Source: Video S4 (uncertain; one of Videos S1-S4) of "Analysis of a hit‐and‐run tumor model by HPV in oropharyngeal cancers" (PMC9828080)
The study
The authors use a human HPV type 16-positive oropharyngeal cancer line, UDSCC2 (SCC2), that constantly makes Cas9. Doxycycline switches on a guide RNA, so a chosen viral gene can be cut, and they test what this does to the cells in culture and to tumors in mice.

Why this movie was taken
It is one of a set following cultured SCC2_Cas9 cells in 24-well plates at 37°C and 5% CO2. The set appears to cover guides against HPV16 E7, HPV16 E6, and HPV18 E7 (the off-target control), and possibly cells with no guide. Which one is shown here is not labelled. Doxycycline was used at 10 µg/ml. Imaging is stain-free phase holography (Holometer): there is no fluorescent marker, and brighter grey generally means thicker or optically denser material. Single panel; printed scale bar 100 µm; frame interval and total duration not given.

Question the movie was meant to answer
How do the number, shape and behaviour of the cells change, if at all, over the recording?

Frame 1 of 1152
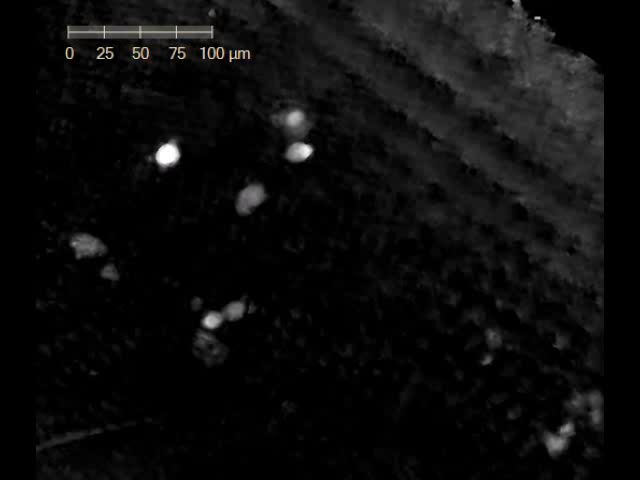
These are HPV16-positive oropharyngeal carcinoma cells, epithelial tumour cells that normally attach, spread and grow into cohesive islands. In such cancers, viral E6 promotes p53 degradation through E6AP, and E7 inactivates RB family proteins, so the cells keep cycling with their arrest and death checkpoints muted. These cells carry Cas9 constantly, and doxycycline supplies the guide. Cutting E6 or E7 would be expected to restore p53 or RB control once the existing viral protein decays, whereas an HPV18 E7 guide should find no target. Because the guide here is unlabelled, the cells' behaviour alone cannot establish which gene, if any, is being cut.

At the start the culture is very sparse: roughly ten cells or cell-like bodies sit singly or in loose pairs, with no epithelial sheet. Several are compact and optically thick, including an intensely bright round body about 16 µm across, which could be one rounded cell or two stacked cells whose thicknesses add. Others are dimmer, flatter and irregular, as if partly spread. Rounded cells could be newly settled, preparing to divide or dying; one frame cannot separate these. The touching pair low in the field may be sisters or simply neighbours, and the smallest bodies may be fragments. The broad grey bands toward the well's edge are probably phase background, not cells.

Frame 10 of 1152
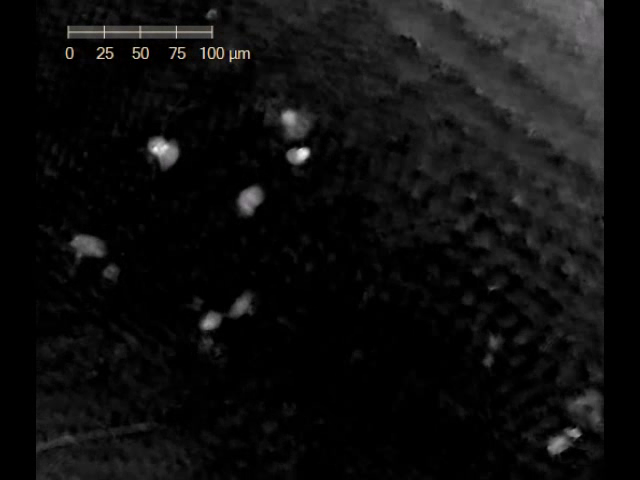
The cells are mostly settling and sliding apart rather than multiplying. The intensely bright round body comes apart into two overlapping cells: a compact, mottled one slides off a thinner, smoother partner, and the brightest patch stays where they still overlap. Their summed optical thickness changes little while the peak falls, which fits two stacked cells separating better than one rounded cell flattening. They are unequal in texture and thickness, so they look more like loosely attached neighbours than fresh daughters, although sisters from an earlier division cannot be excluded. Sliding this freely also means that neither is yet firmly spread on the plastic.

The lower pair elongates and draws slightly apart, so these cells are probably adherent and motile. The mottled body beneath them fades to scraps, either a cell flattened below the phase threshold or a dying remnant dispersing. The other cells largely hold position, and no completed division is visible. Nothing here points to E6 or E7 loss; the largest brightness change is phase background near the edge.

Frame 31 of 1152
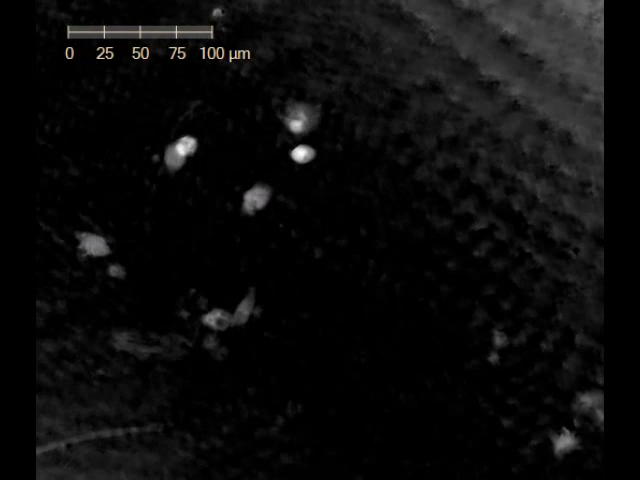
The cells are actively remodelling their shape and contacts, but they are neither multiplying nor clearly migrating across the dish; a small shift shared by the whole field is stage drift. In the left-hand doublet, the dense, mottled cell first lies beside its thinner partner with a visible boundary, then stacks over it into one compact mass and comes out on the opposite side. This is two loosely attached cells rolling over each other; one cell with a fixed dense cap would not pass through two separate outlines.

The compact cell below the broad, thin-edged one briefly stretches up to touch it, then rounds again, probably extending and retracting an actin-based protrusion before stable adhesion. In the lower pair, one cell becomes a spindle about 25 µm long and the other flattens, and they meet again, so their earlier separation was temporary. Such contact could precede island formation. No division is resolved, and nothing distinguishes an E6 or E7 guide from the control.

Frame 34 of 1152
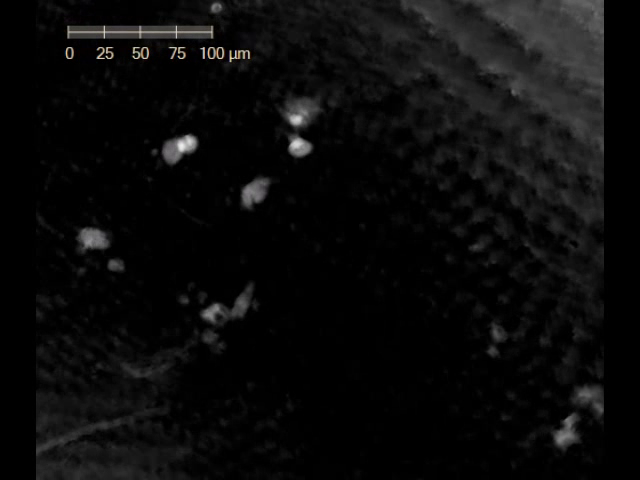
The cells keep probing their surroundings without dividing or migrating clearly; the common displacement is again stage drift. The compact cell beneath the broad one loosens from a smooth, dense oval and, within a frame, extends a short process toward that neighbour. This repeats its earlier stretch, so it probably cycles between actin-driven protrusion and myosin-driven retraction, with no lasting junction yet.

In the left doublet, the thinner partner rounds up while the dense part looks two-lobed, brightest where the partners meet. Overlapping cells would add their optical thickness there, which favours two cells, though a lobed or dividing dense cell remains possible. The spindle cell keeps its shape and its contact with its flatter partner, whose dark centre could be a vacuole or a phase-reconstruction gap. Near the far edge, an irregular cell lengthens toward its neighbour. These brief shape changes reveal nothing about which guide is present.

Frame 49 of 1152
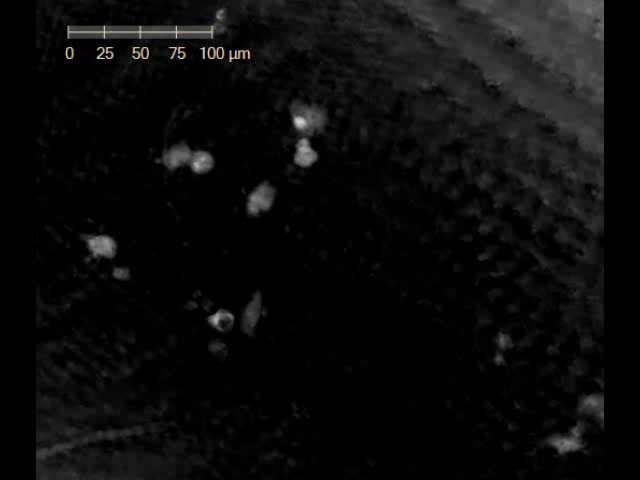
The cells are still exchanging shapes and contacts rather than increasing in number. In the left doublet, the dense cell lies over its flatter partner, then slides off until the two sit side by side with a clear boundary. The dense cell looks brightest while stacked and dims once clear, as expected if their optical thicknesses add, so these remain two loosely attached cells, possibly sisters from an unseen division.

The compact cell beneath the broad one repeatedly extends and rounds up, ending with a knob toward its neighbour. That rounded knob could be a pressure-driven bleb, so my earlier actin-driven reading is less secure; reversible blebbing alone does not mean apoptosis. On its other side, a thin strand about 20 µm long comes and goes between this cell and the larger single cell below it. It broadens where it meets the lower cell, so it is probably a fine process from that cell, probing or holding its neighbour.

The spindle cell loses its contact with the lower partner, leaving a gap of about 6 µm, so no stable junction had formed. The partner's dark centre persists and becomes ring-bounded, perhaps a large vacuole, though a phase-reconstruction error remains possible.

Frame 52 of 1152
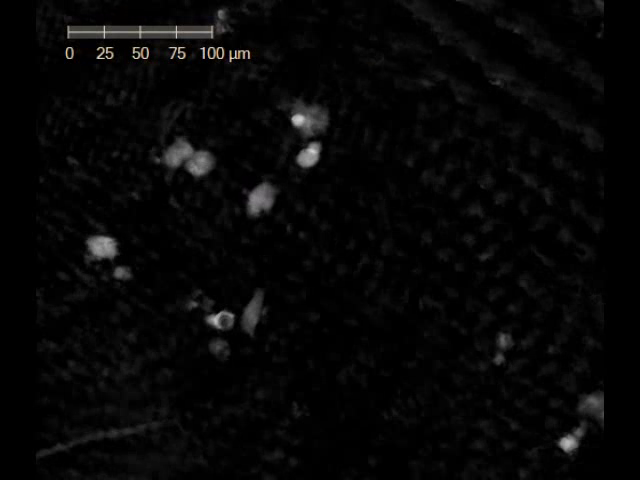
The cells are still trading rounded for spread shapes, and none completes a division. Near the far edge, the irregular cell pulls in abruptly: its body, about 25 µm across, becomes a dense mass of roughly 13 µm, leaving a thin tail toward its neighbour. Myosin-driven contraction around a remaining adhesion would do this, although rounding before mitosis or death remains possible.

The left doublet does the reverse. Its dense cell broadens and dims to match its partner, with a cleft between them, so it is probably flattening onto the dish.

The compact cell shortens its knob, then becomes a tilted oval with a dense spot at the same end. Such quick reversal fits blebbing or cortical contraction, without establishing apoptosis. The strand between this cell and the larger one below returns briefly. It runs from one cell to the other, away from the curved fibre that lies along the left doublet, and it links the same two cells as before, so a thin cellular process is more likely than a passing fibre.

The ring-bounded cell and spindle remain apart. These changes do not identify the guide.

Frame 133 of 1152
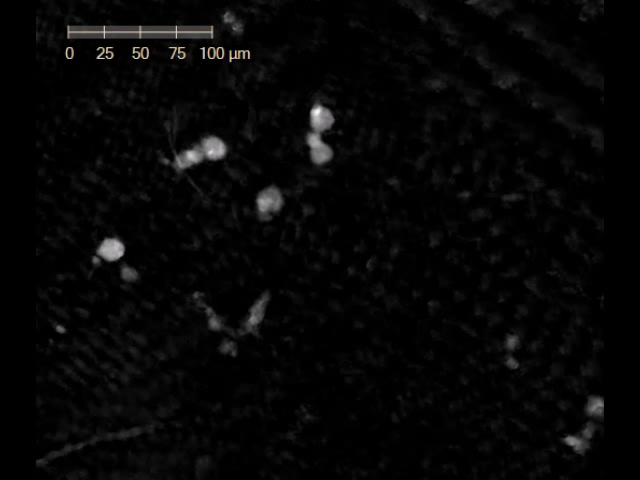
Several cells are pulling in rather than spreading, and one may have divided. In the left doublet, the left-hand cell lengthens, narrows at its waist into two lobes, then becomes two separate bodies about 13 µm across that regroup with the neighbour as a chain. Cytokinesis would do this, but the cell never rounded up densely first. Two overlapping cells parting is also possible, and the strand crossing the waist blurs the view.

The broad cell withdraws its thin lobe into a compact, thick body of about 16 µm, and the cell at the far left rounds smoothly; both could be loosening adhesions or preparing for mitosis. The compact cell beneath the broad one pinches its knob into a small round body between them, then takes it back, as a large reversible bleb would. The far-edge cell lengthens again only in part and then holds one shape, so whether it recovered is unclear.

The ring-bounded cell touches the spindle, then its hollow widens to about 20 µm and vanishes, leaving thin, uneven material. A swelling vacuole that collapses is plausible, as is extreme flattening; lysis is unproven. None of this identifies the guide.

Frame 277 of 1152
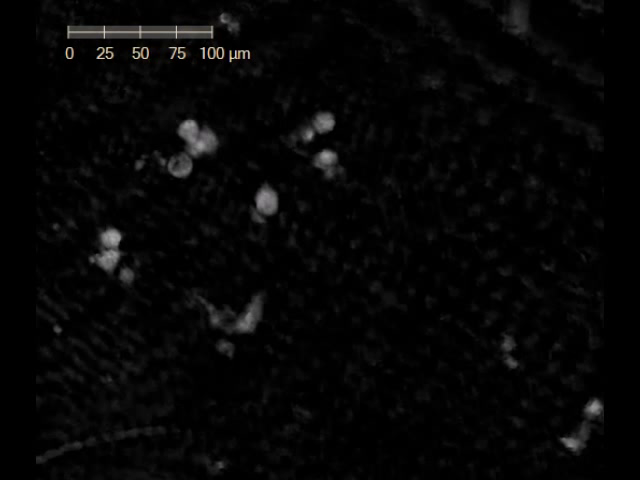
At least one cell has now completed the cycle, while others begin to shed material. The far-left cell, which had rounded smoothly, splits early in this interval into two similar bodies about 15 µm across. From a parent of about 19 µm this is close to halving its volume, so mitosis and cytokinesis explain it best. One daughter stays round; the other becomes irregular with short processes.

The left cluster probably divided too. Its large round cell gives way to a burst of ragged lobes, out of which the cluster resolves into four rounded bodies with little change in total optical thickness, though overlap hid the split. One then stretches into a spindle and bunches up again, while the lowest turns into a pale disc with a sharp rim, suggesting a swollen vacuole or early loss of cell contents.

In the pair toward the upper right, a dense knob about 9 µm across comes clear of the former broad cell. The cell below throws out large lobes and loses about a third of its summed optical thickness, leaving pale pieces beside it. Blebbing with shedding of fragments fits early apoptosis, though death is unproven. The thin remnant stays close to the spindle. Division shows that some cells escape arrest for now, but delayed or incomplete editing would also allow it.

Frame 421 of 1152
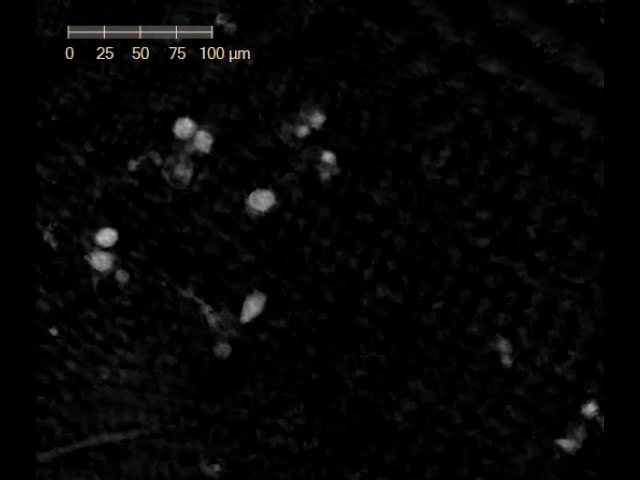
The culture has shifted from dividing to contracting, with some cells probably deteriorating: no new division is visible, and surviving cells are mostly rounded rather than spread. In the left cluster, the sharp-rimmed disc holds its shape at first, then collapses abruptly into faint scraps, which later form a dim, uneven body about 20 µm wide. Sudden loss of thickness fits rupture or collapse of a swollen vacuole. The later body could be a leaky ghost or a flattened survivor, so death is likely but unproven. Beside it, the small body and the former spindle draw into one compact mass, so the cluster now shows two dense cells; overlap, engulfment or rejoining of incompletely separated sisters could each do this.

The spindle low in the field pulls away from its thin partner into a dense, tapered body about 25 µm long, while that partner persists as a drawn-out, beaded strand, perhaps retraction fibres or a dying cell's remains. The large isolated cell thickens late without splitting, possibly entering mitosis. The far-left daughters stay compact, with no sign of spreading into an island. Toward the upper right, the two cells shrink further to small dense knobs with pale material, consistent with continued fragmentation. Restored p53 or RB control could contribute, but so could poor attachment at low density.

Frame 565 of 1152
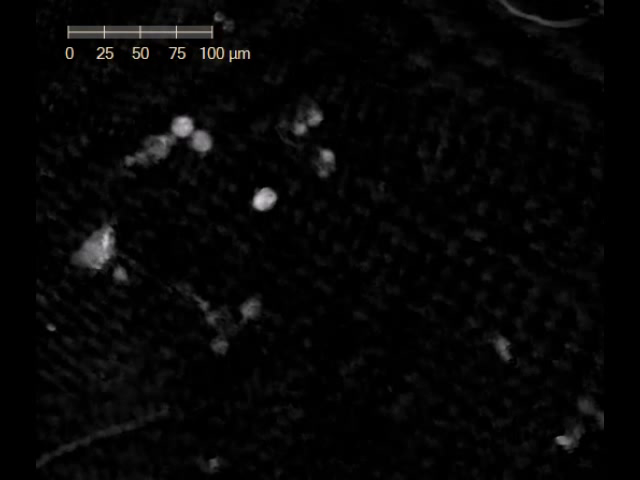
The culture is diverging: one pair spreads while other cells lose thickness, and no new division is visible. The far-left daughters first become uneven, then join into one broad, triangular body about 30 µm across with a dense ridge along one side. Their combined optical thickness is kept through the joining, so neither daughter was shed or lysed; one has probably flattened against or beneath its sister, though fusion, or a division that never fully separated, is also possible.

In the left cluster, the pale, ring-like body probably travels around its two compact neighbours and back while they barely move. Such mobility weakens my earlier reading of likely death, although a loosely attached ghost could drift this way.

The spindle shortens and becomes lobed, then within a few frames loses over half its summed optical thickness while shrinking to an uneven body about 13 to 15 µm wide. It does not broaden, so rupture and loss of contents explain this better than flattening. The large isolated cell stays compact and dense without splitting, so its suspected mitosis is unconfirmed. This mixed outcome fits uneven editing, but also sparse-culture stress.

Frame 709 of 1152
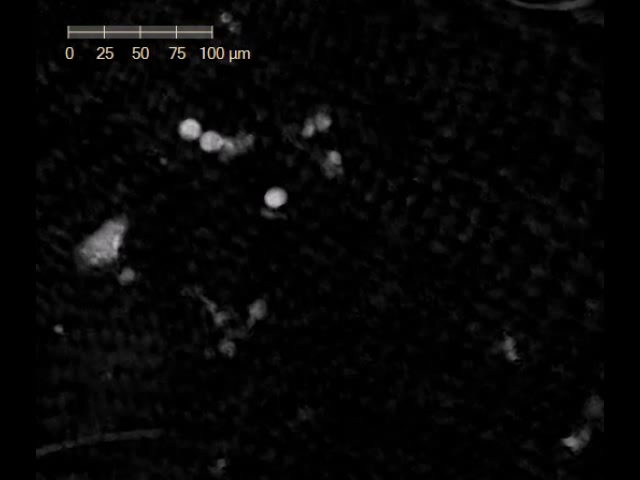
The culture now separates into a few active cells and others that have gone quiet, still with no new division. The far-left body keeps its hold and lengthens to about 43 µm, its dense ridge still in place. Its summed optical thickness rises by about a quarter while the isolated cell's does not, so it is probably still growing as well as spreading.

In the left cluster, the pale, irregular body again goes round its compact neighbours: it first tucks in beneath them, then passes under and out the far side, ending stretched away from them and leaving small scraps behind. A live, motile cell could do this, but the body jumps between positions and shapes within a few frames, so a loose remnant swinging on a tether fits at least as well.

The large isolated cell stays round and dense, but thin lobes appear at different sides and disappear. This fits reversible blebbing, perhaps circulating around the cortex, and its prolonged rounding without a split argues against normal mitosis. The faint strand, former spindle and upper-right knobs hardly change shape, making inactive or dead remains more likely. Persistent rounding could reflect oncogene loss or poor adhesion; the guide remains undetermined.

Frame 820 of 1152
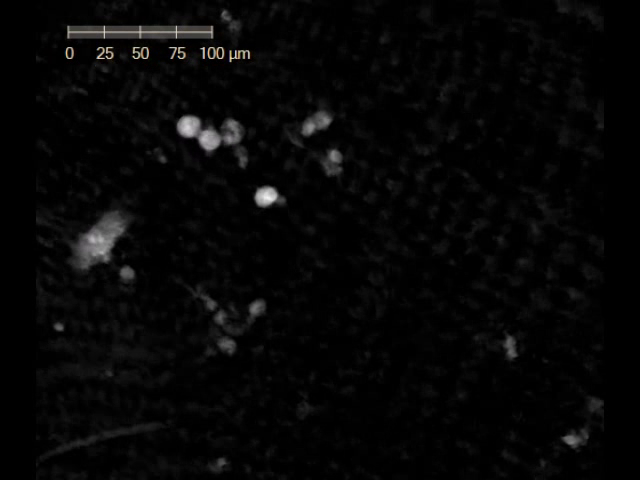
The culture remains mostly stalled: no cell divides, and only the far-left body still clearly holds a spread shape. Its dense ridge persists at first, then softens into a mottled, elongated body about 50 µm long. The cytoplasm or an overlapping sister is probably flattening along the dish, though no boundary shows whether this is one cell or two.

In the left cluster, the pale body keeps shifting beside its dense neighbours. It looks ragged in some frames and rounded and hollow in others, ending about 15 µm across and trailing a smaller piece that at times separates. Vacuolation and fragmentation would explain this, as would a lobed remnant tumbling to show different faces; both make a healthy cell less likely, but death is still unproven.

The large isolated cell stays round while its small appendage disappears, then returns on other sides. Blebbing fits, but so does a weakly attached cell rolling with a fixed bleb or fragment. The faint remnants barely change. Stalled proliferation fits oncogene loss or sparse-culture stress equally.

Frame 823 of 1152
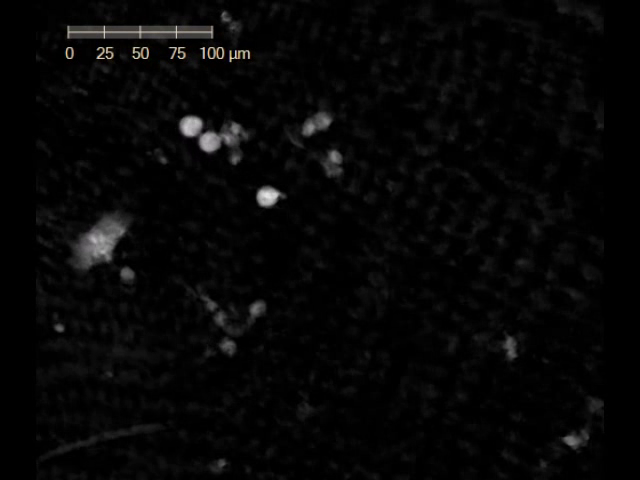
The pale cell of the left cluster loses its hollow, rounded outline within three frames, while its two dense neighbours stay smooth and round. Its mass is now an uneven set of lobes with a ragged outer edge. The smaller trailing piece has become more compact and lies closer, joined to the main body by faint material. Collapse of a swollen vacuole or fresh protrusions would do this, but the cell had already alternated between round and ragged views while swinging beside its neighbours, so a lobed body tumbling to another face is the simplest reading. Because the piece appears reconnected, it may be a tethered lobe rather than a true fragment; neither death nor recovery is established.

The large isolated cell stays round and dense, but its blunt appendage narrows to a small pointed tip on the same side, as a retracting bleb or a turning tethered fragment would. The far-left body remains spread, the faint remnants are unchanged, and no cell divides.

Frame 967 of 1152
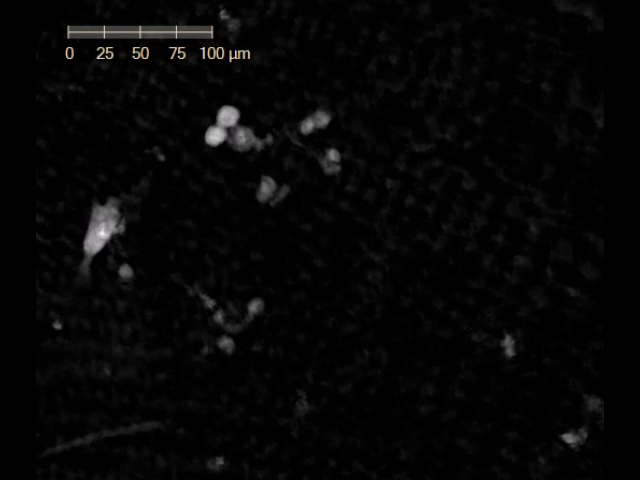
The large isolated cell, rounded for hundreds of frames without dividing, has probably now died. It stays smooth and dense with a small appendage until late in the interval, then loses about half its summed optical thickness within roughly two frames, leaving an uneven body about 13 by 19 µm with a separate-looking elongated piece beside it. Flattening should broaden a cell and keep its total, so membrane rupture and loss of contents fit better. Prolonged mitotic arrest, apoptosis ending in lysis, or failed adhesion could each lead here.

The far-left body lengthens a little further, then narrows from a broad sheet to a wedge with a thin tail and ragged threads along its flank. It keeps its total optical thickness, so it is probably contracting around its remaining adhesions rather than failing, though polarising to migrate is possible.

In the left cluster, the two dense cells briefly overlap, part and pivot, showing weak attachment. The pale cell is round and mottled again for most of the interval and swings from one side of them to the other, so its ragged look did not mark a lasting collapse. No cell divides, and the outcome still cannot identify the guide.

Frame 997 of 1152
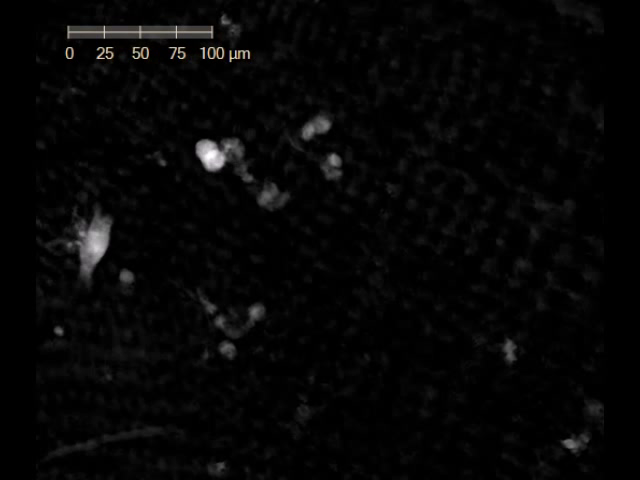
The far-left cell remains active while its neighbours only jostle, and no cell divides. The ragged threads on the flank facing the small round body shrink away as that flank smooths. A small lobe then appears on the opposite flank and quickly becomes branching processes reaching about 25 µm, while the body keeps an elongated shape. Actin-driven protrusions choosing a new side would explain this, though a loose fragment or failing sister passing beneath it could also. Retraction fibres are less likely, because the body has shifted slightly toward these threads, not away. My earlier emphasis on contraction was too strong.

In the left cluster, the two dense cells roll over one another and swing around the pale cell; their brightening is overlap, with phase errors at the thickest points. The pale cell's trailing piece swings with it, which favours a tether over a free fragment.

The collapsed isolated cell closes the gap to its side piece, becoming a lobed body about 22 µm wide. It stays dim and does not re-round, consistent with death.

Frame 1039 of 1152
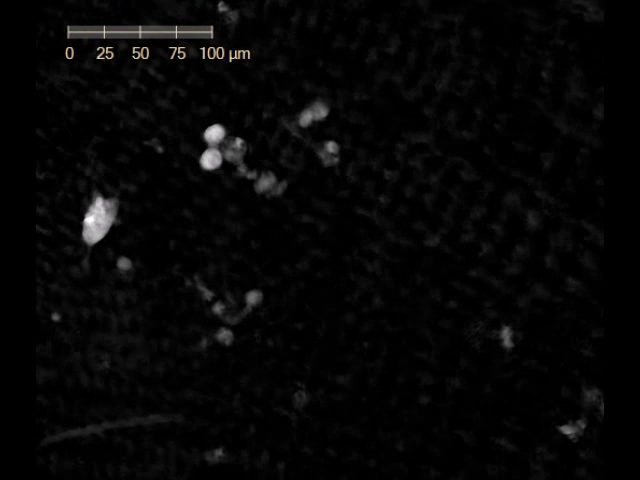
The far-left cell has switched from probing to contracting. Its branching processes persist at first, then thin out and disappear, and the body shortens from about 50 to 38 µm while becoming denser. Its total optical thickness holds, so it is pulling in rather than losing contents. Most of the shortening comes from one end, which draws in about 15 µm and leaves a thin tail, probably a retraction fibre, while the other end moves only a few micrometres. Myosin-driven contraction after adhesions release would do this, as rear retraction in a moving cell, early mitotic rounding or the start of failure. No loose fragment appears as the processes vanish, so they were more likely the cell's own. The contraction I downplayed last time has now clearly happened.

In the left cluster, the two dense cells slide from overlap into separate spheres about 15 µm across. Both were already present, so this is separation, not division. The pale cell's trailing piece now reaches the collapsed isolated cell, and while it does the pale cell largely stops swinging. Catching on a fixed point would steady a loosely tethered group, so the earlier swinging was probably passive tumbling rather than crawling. The collapsed cell stays dim, consistent with death.

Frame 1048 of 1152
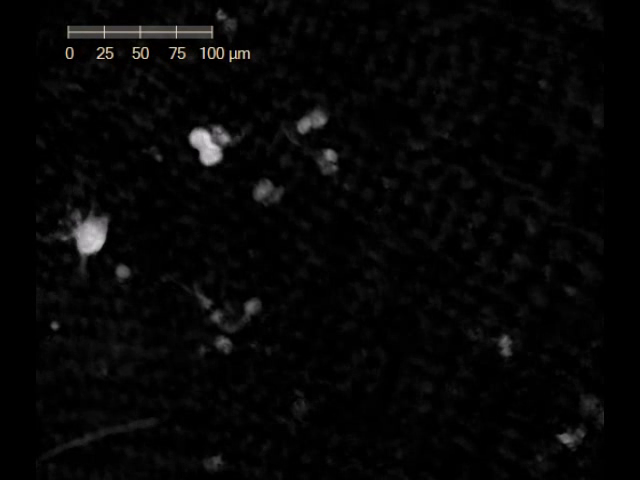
The far-left cell combines contraction with fresh protrusion. Its body continues to shorten, from about 37 to 32 µm, into a compact, dense form, and its thin tail persists. Partway through the interval, short processes emerge from the flank facing away from the small round body, then branch and reach about 25 µm outward. After allowing for stage drift, the body shifts a few micrometres toward them, so they are more likely actin-driven protrusions than retraction fibres. They return to the flank that lost its processes earlier, which makes mitotic rounding or imminent death less likely, although irregular terminal blebbing remains possible.

In the left cluster, the dense cells draw together gradually. Within the last frame step they overlap, and the pale cell swings about 18 µm around them. Its trailing material leaves the collapsed cell and reappears faintly on another side. The swing resumes as that contact is lost, which supports a loose tether and passive tumbling. The dense pair's waist reflects overlap, not division. The other remnants hardly change.

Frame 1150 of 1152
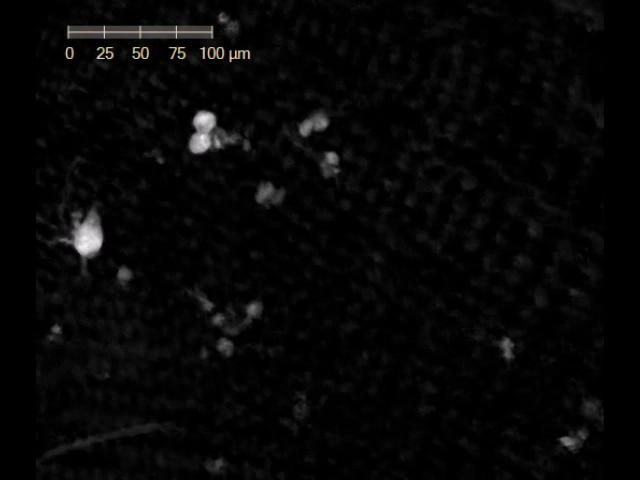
The far-left cell keeps protruding but gains no ground. Its branching processes stay on the same flank, shortening and then reaching out again, while the dense body stays about 21 µm wide and draws out a tapered end opposite the thin tail. Actin-driven protrusion against adhesions that still hold would do this. The drawn-out end weakens mitotic rounding further, though slow failure remains possible.

In the left cluster, the dense cells repeatedly stack and separate, always as the same two spheres about 15 µm across. The pale cell swings to every side of them, at times hidden beneath, often by a large angle within a frame or two, and ends near where it began with its trailing material. Such repeated circling without escape fits passive tumbling on a loose tether, whether the cell is alive or not, and shows that these cells have little grip on the dish.

The dim remnants do not recover. Despite early divisions, the culture therefore ends sparse, with three optically dense bodies and no epithelial island. That fits restored p53 or RB control, but equally poor survival at low density, and the guide remains undetermined.

